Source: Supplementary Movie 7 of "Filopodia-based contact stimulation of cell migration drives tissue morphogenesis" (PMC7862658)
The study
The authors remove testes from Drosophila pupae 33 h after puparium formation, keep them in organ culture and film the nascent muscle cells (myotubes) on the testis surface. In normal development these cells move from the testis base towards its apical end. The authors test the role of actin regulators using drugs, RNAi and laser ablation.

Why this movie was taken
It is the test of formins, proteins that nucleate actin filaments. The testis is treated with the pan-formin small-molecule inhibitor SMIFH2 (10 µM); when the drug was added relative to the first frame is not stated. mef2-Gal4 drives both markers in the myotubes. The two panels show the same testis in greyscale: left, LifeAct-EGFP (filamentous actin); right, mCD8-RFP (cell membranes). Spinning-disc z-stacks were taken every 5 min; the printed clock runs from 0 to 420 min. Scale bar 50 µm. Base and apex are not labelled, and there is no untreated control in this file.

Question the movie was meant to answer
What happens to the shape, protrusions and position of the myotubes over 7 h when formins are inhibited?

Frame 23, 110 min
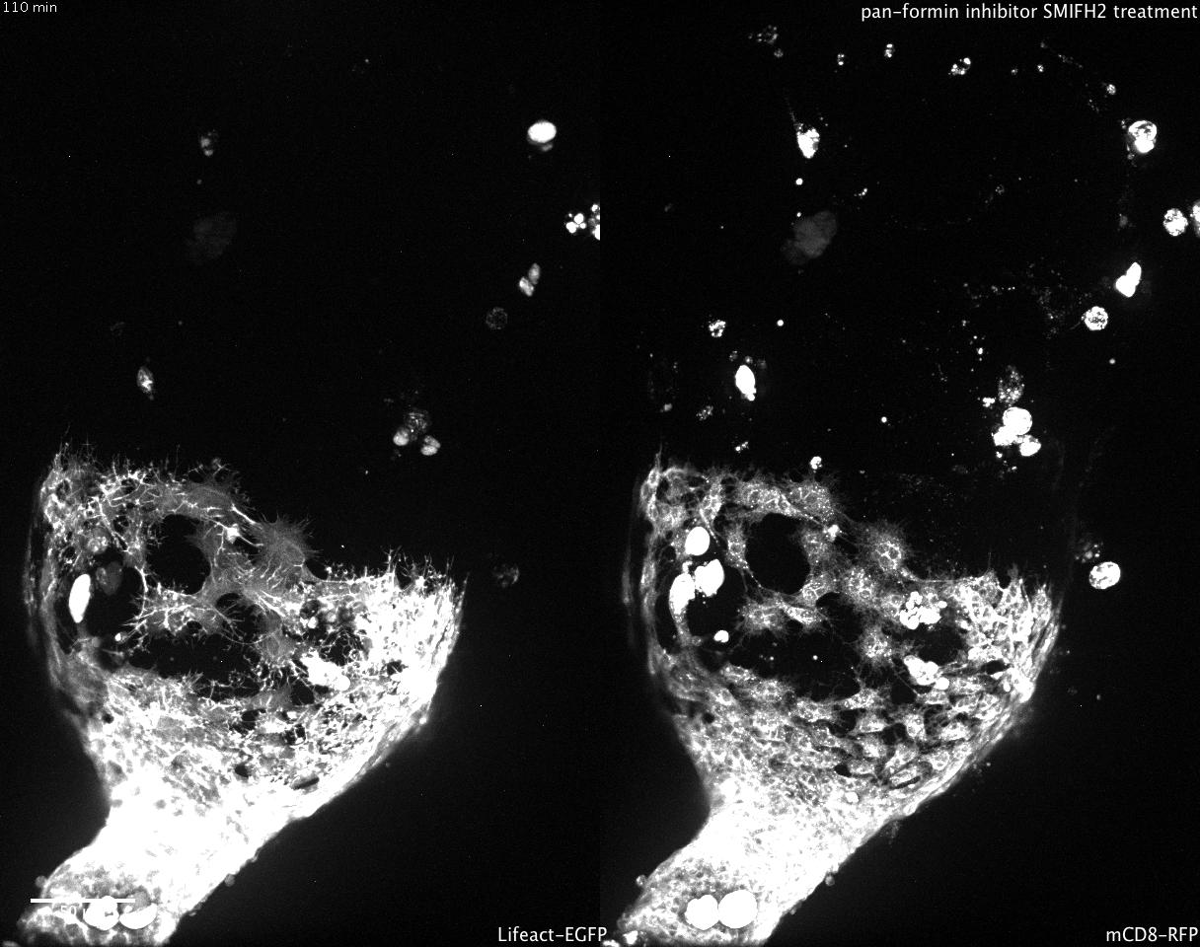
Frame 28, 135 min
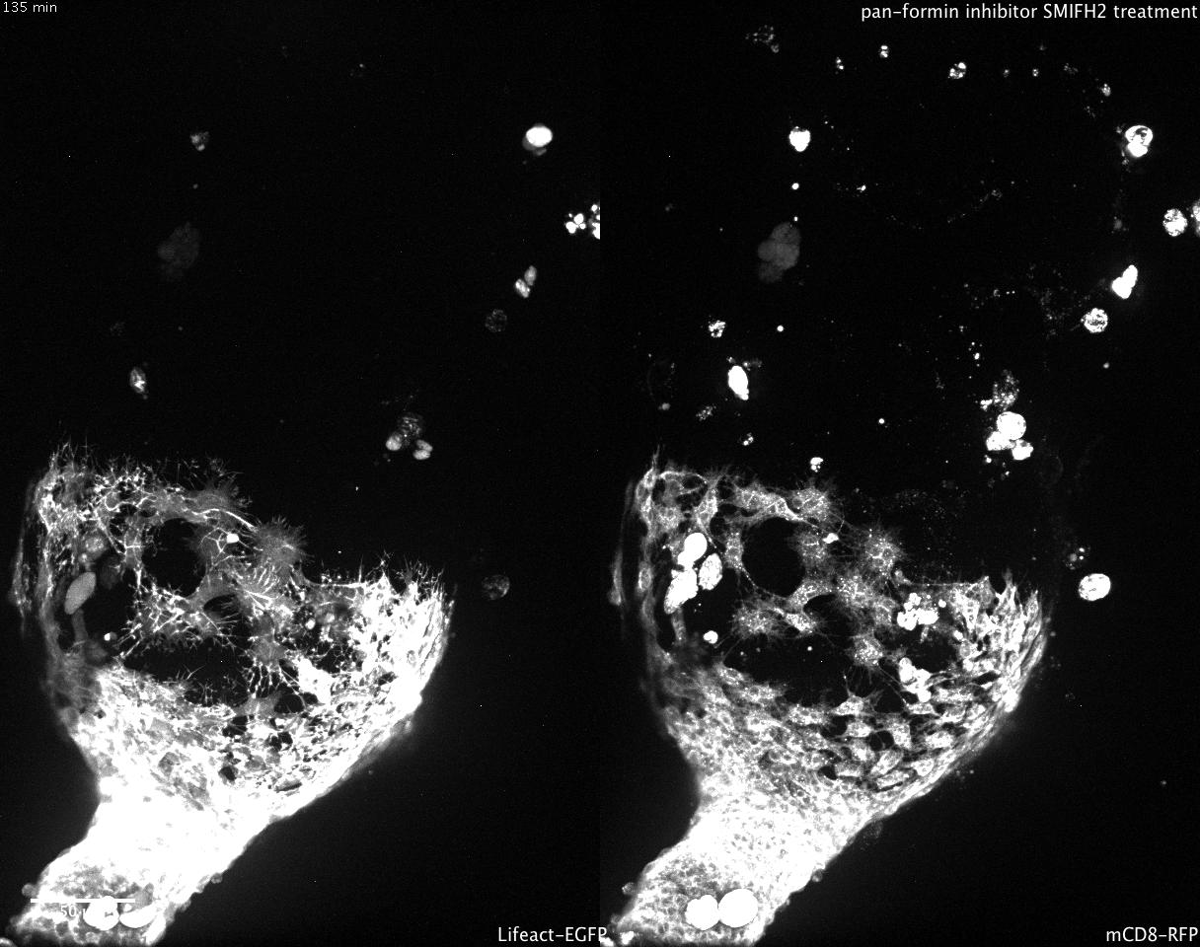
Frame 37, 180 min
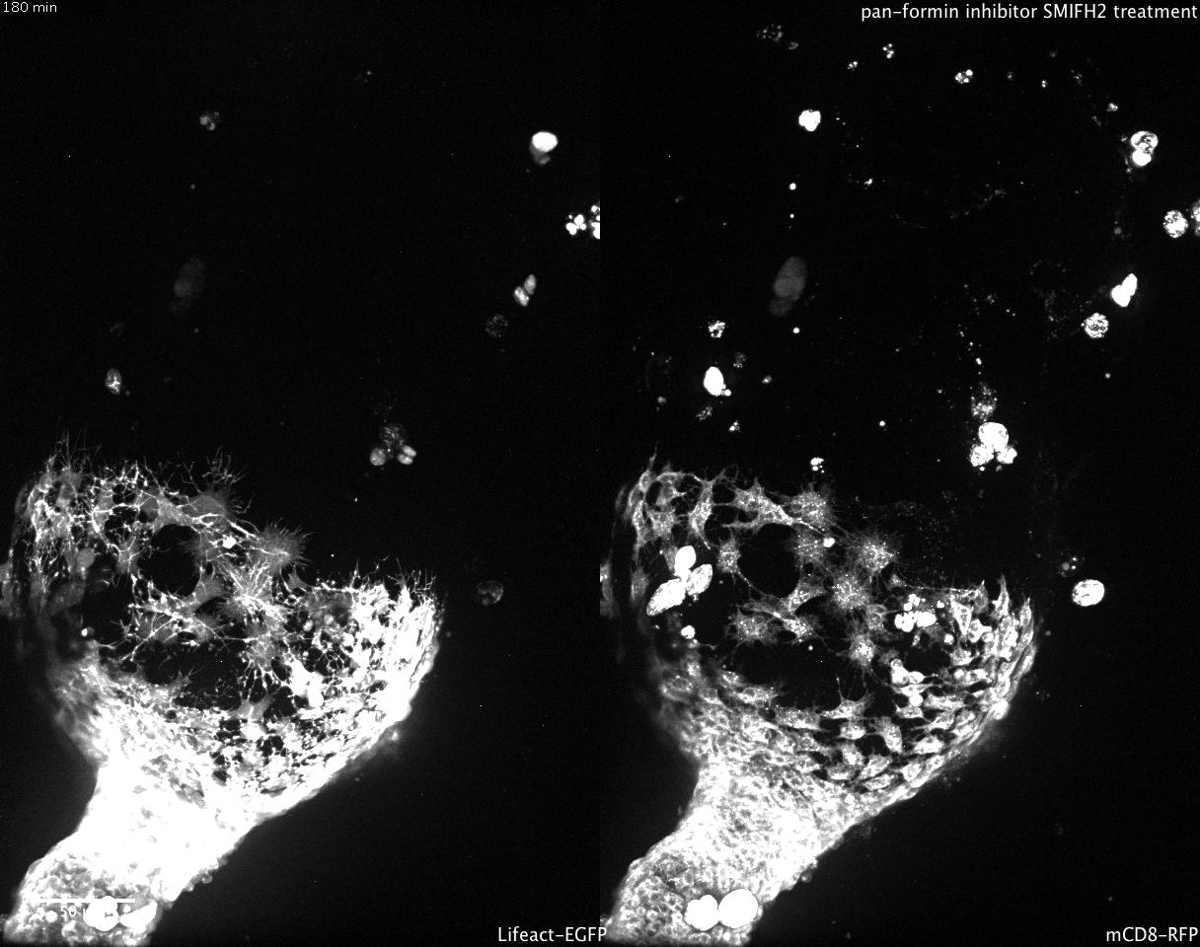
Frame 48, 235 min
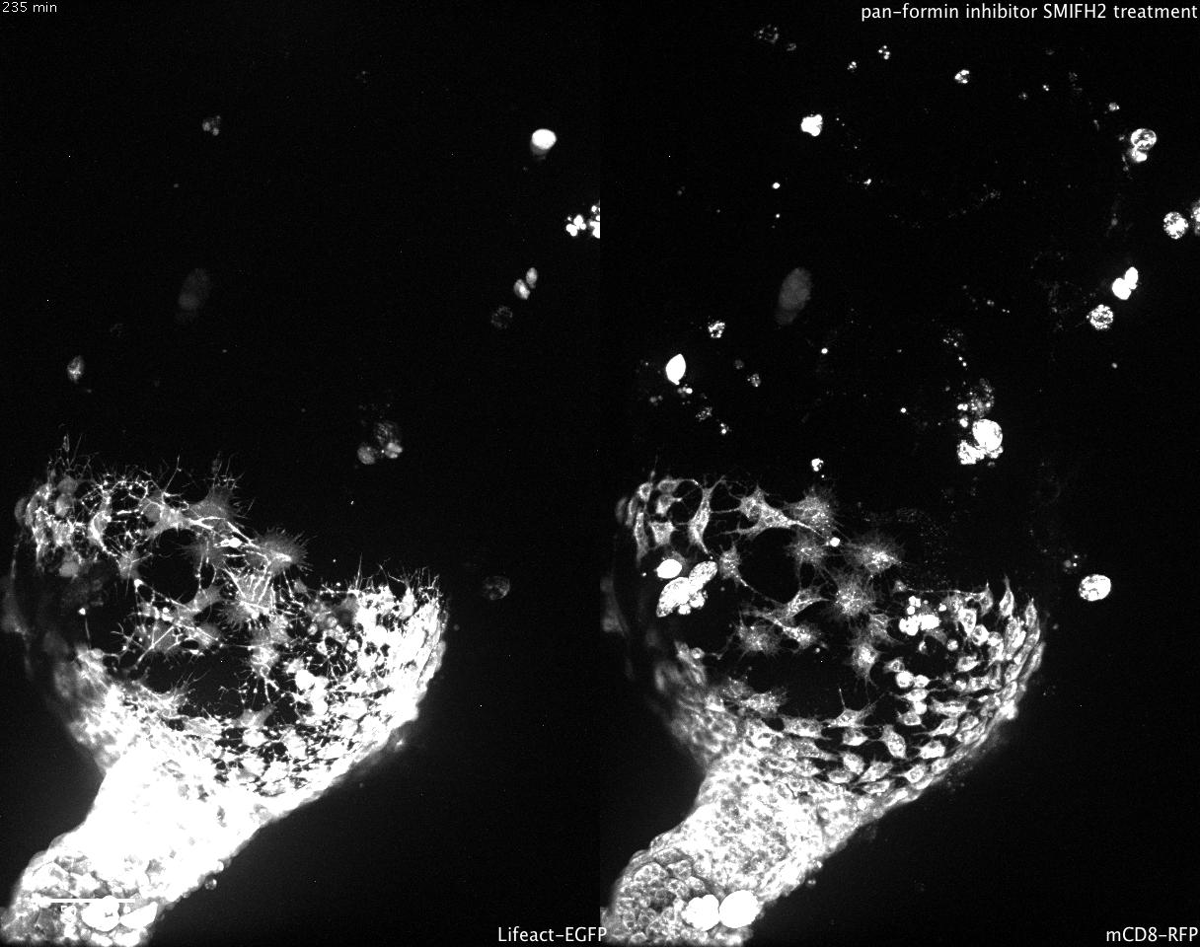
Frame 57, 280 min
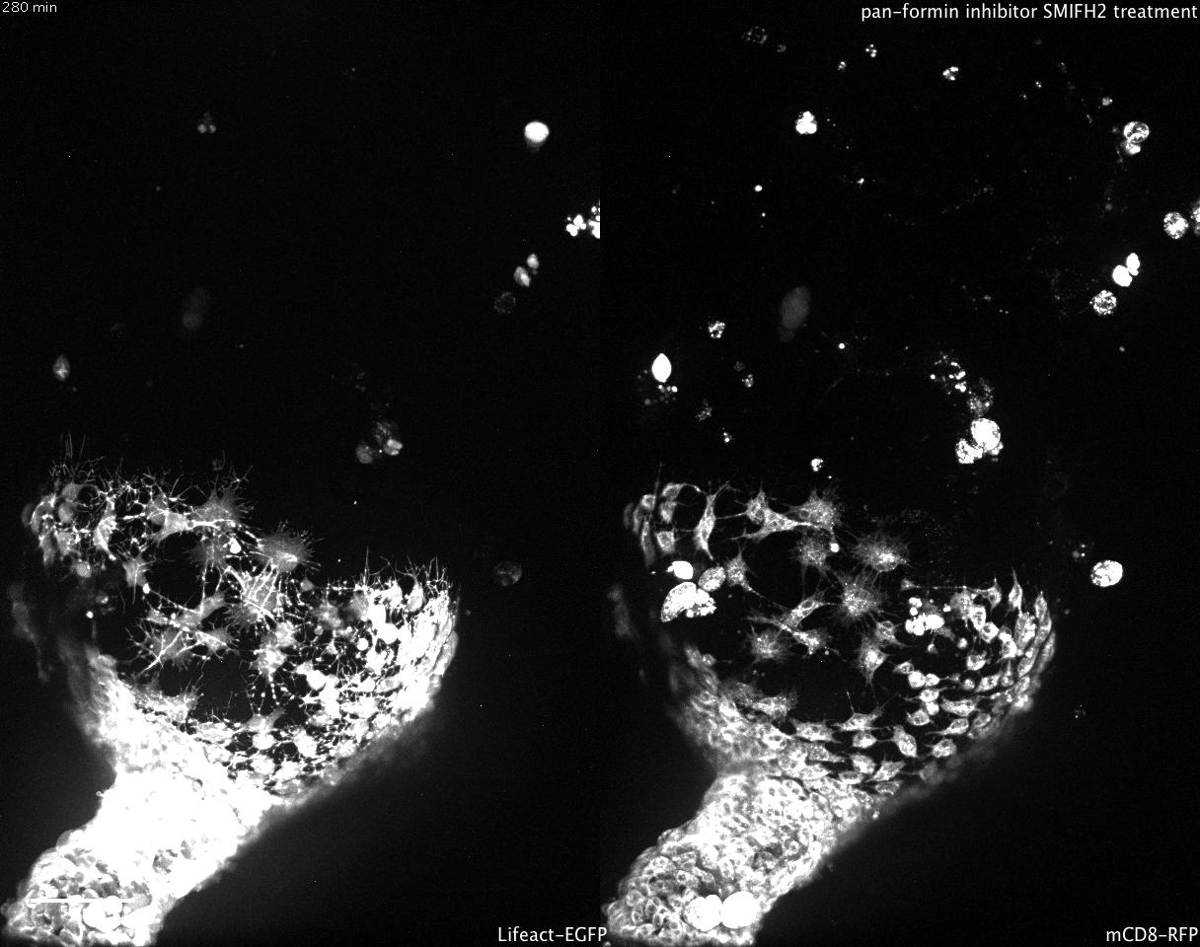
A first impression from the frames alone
Frontal spikes appear to become longer and more branched under the formin inhibitor while broad margins disappear. Seen: at 0 min the middle front has broad margins with short spikes. From about 95-165 min it carries wispy, forked LifeAct-positive processes reaching onto bare testis, and these are still there at 420 min. A tree-like mesh also fills the spaces between flank cells. Known: formins elongate the unbranched filaments of filopodia, so fewer or shorter spikes would be the simple expectation. Inference: formin inhibition may shift actin from broad margins into long, Arp2/3- or Ena-supported processes. Alternatively, many processes are retraction fibres left by withdrawing margins. Those at the outer front that reach beyond the earlier margin would have to be real growth. The length change was not measured.

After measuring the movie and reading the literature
Late branched spikes mostly stand where edge withdrew
In one fly testis given a formin-blocking drug, the front of the muscle-cell sheet breaks into long forked strands: early on many spikes reach past the old broad edge, but by the end most strands stand on ground that the edge used to cover before it pulled back.

What cannot be shown comes first: this movie has no adhesion marker, no DMSO partner, no replicate among the movies, and frames before about 80 min drift too much for a footprint test. The cause of the branched strands is therefore inferred.

The observation is real. In the formin-inhibitor movie the broad front margins break up, and longer, forked, LifeAct-positive processes take their place. At the measured front the broad area falls from 1987 to 701 um2 between 95 and 420 min and the median tip-to-edge gap grows from 2.0 to 9.7 um. Total branch points rise and then fall; branches per length show no clear rise. None of four other movies (CK666, arp3 RNAi, two untreated) shows this break-up by eye.

Did the spikes grow, or did the edge leave them behind? Two debris landmarks ahead of the front are static from frame 20, so this can be asked there. The answer changes with time. At 115 min, 0 of 6 strands lie wholly on ground the broad margin covered at 80-95 min, and at 165 min only 3 of 10; 13 of 32 tips then lie outside everything occupied at 80-95 min. Early extension is thus real, and speaks against pure withdrawal. Later the picture reverses: 14 of 18 strands at 280 min and 7 of 10 at 420 min lie wholly on old broad ground, because the broad edge moved back 12.6 um and the outermost signal only 5.2 um. At the most sensitive threshold the 280-min count is only 4 of 11. Close-ups show holes opening behind bright foci left at the old edge. One fork still enters new ground after 275 min. The same test reports margin advance in three other movies, so it can see outward movement.

The source paper already reports contracted SMIFH2 cells with highly branched protrusions (Fig. 2k). It also reports that adding CK666 removes the branched protrusions while cells contract more. That supports an Arp2/3 role in branches and argues against wholly passive strands; it does not say what sets their length. Fig. S2 plots SMIFH2 migration, not protrusions. SMIFH2 also inhibits Drosophila myosins in vitro, and formin RNAi is mostly without phenotype apart from one dia line and driver, so formin specificity is not settled.

The phenotype is known. What is left as new is a footprint measurement in one testis, suggesting that late strands are mostly withdrawal remnants.

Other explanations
1. Shift from formins to Arp2/3-built processes (paper). For: branches lost with CK666 co-treatment, Arp3-EGFP at branch points; extension at 115-165 min. Against: late position on old ground; branching per length does not clearly rise; by the same crude measure the CK666-only movie gives 2.6-7.5 branch points per 100 um against 6.8-9.6 here, an overlap, though its window holds debris. About 25% as main source of late length; about 65% as needed to form or keep branches. Not tested by me.
2. Off-target inhibition of myosins. For: IC50 about 2 micromolar on Drosophila myosin 5 in vitro, against 10 micromolar used. Against: Rok inhibitor and sqh RNAi cells still migrate and form long processes and gaps. About 25% as contributor.
3. Toxicity or general detachment. For: left-flank cells round up by 420 min. Against: one fork still extends after 275 min. About 25% as contributor.
4. Drift, focus or display. Landmarks static from frame 20, both channels and three thresholds agree on direction. Below 5% for the effect; brightening affects lengths.
5. Ena/VASP-supported growth: untested.
Items 1-3 can act together.

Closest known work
Nearest: PMC7862658 (opened; source). Same drug, cells, contraction, branched processes and the SMIFH2 plus CK666 test. Left as new: only the measurement, in one testis, of where strands stand relative to the earlier broad edge.
PMC8121067 (opened in passages): SMIFH2 inhibits several myosins and its use for filopodia is questioned; no testis or branched strands in passages read.
PMC5386218 (opened in passages): SMIFH2 gives lamellipodia then filopodia-like protrusions in human lines over hours; no branched remnants in passages read.
PMC6689027 (abstract only): formin and myosin IIA affect filopodia adhesion.
PMC5769643 (abstract only): testis myotube migration needs Heartless, cadherin and myosin II.
Five searches gave no listed title or abstract on SMIFH2 branched processes as withdrawal remnants.

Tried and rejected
Whole-field registration failed because debris floats and the testis reshapes; voting on puncta disagreed with landmarks fixed by eye, so the 0-60 min footprint the reader asked for was not used. Frames 17-20 may be off by up to about 4 px (2 um) near x 217. A claim that withdrawal explains the 95-165 min lengthening was dropped after counting. A claim of higher branching per length than other movies was not made: windows and debris differ, and CK666 overlaps; in the untreated movie tip-to-edge gaps are dominated by other labelled structures. Flank mesh and right-hand stellate cells were seen, not measured. Tip growth and shrink rates were not tracked.

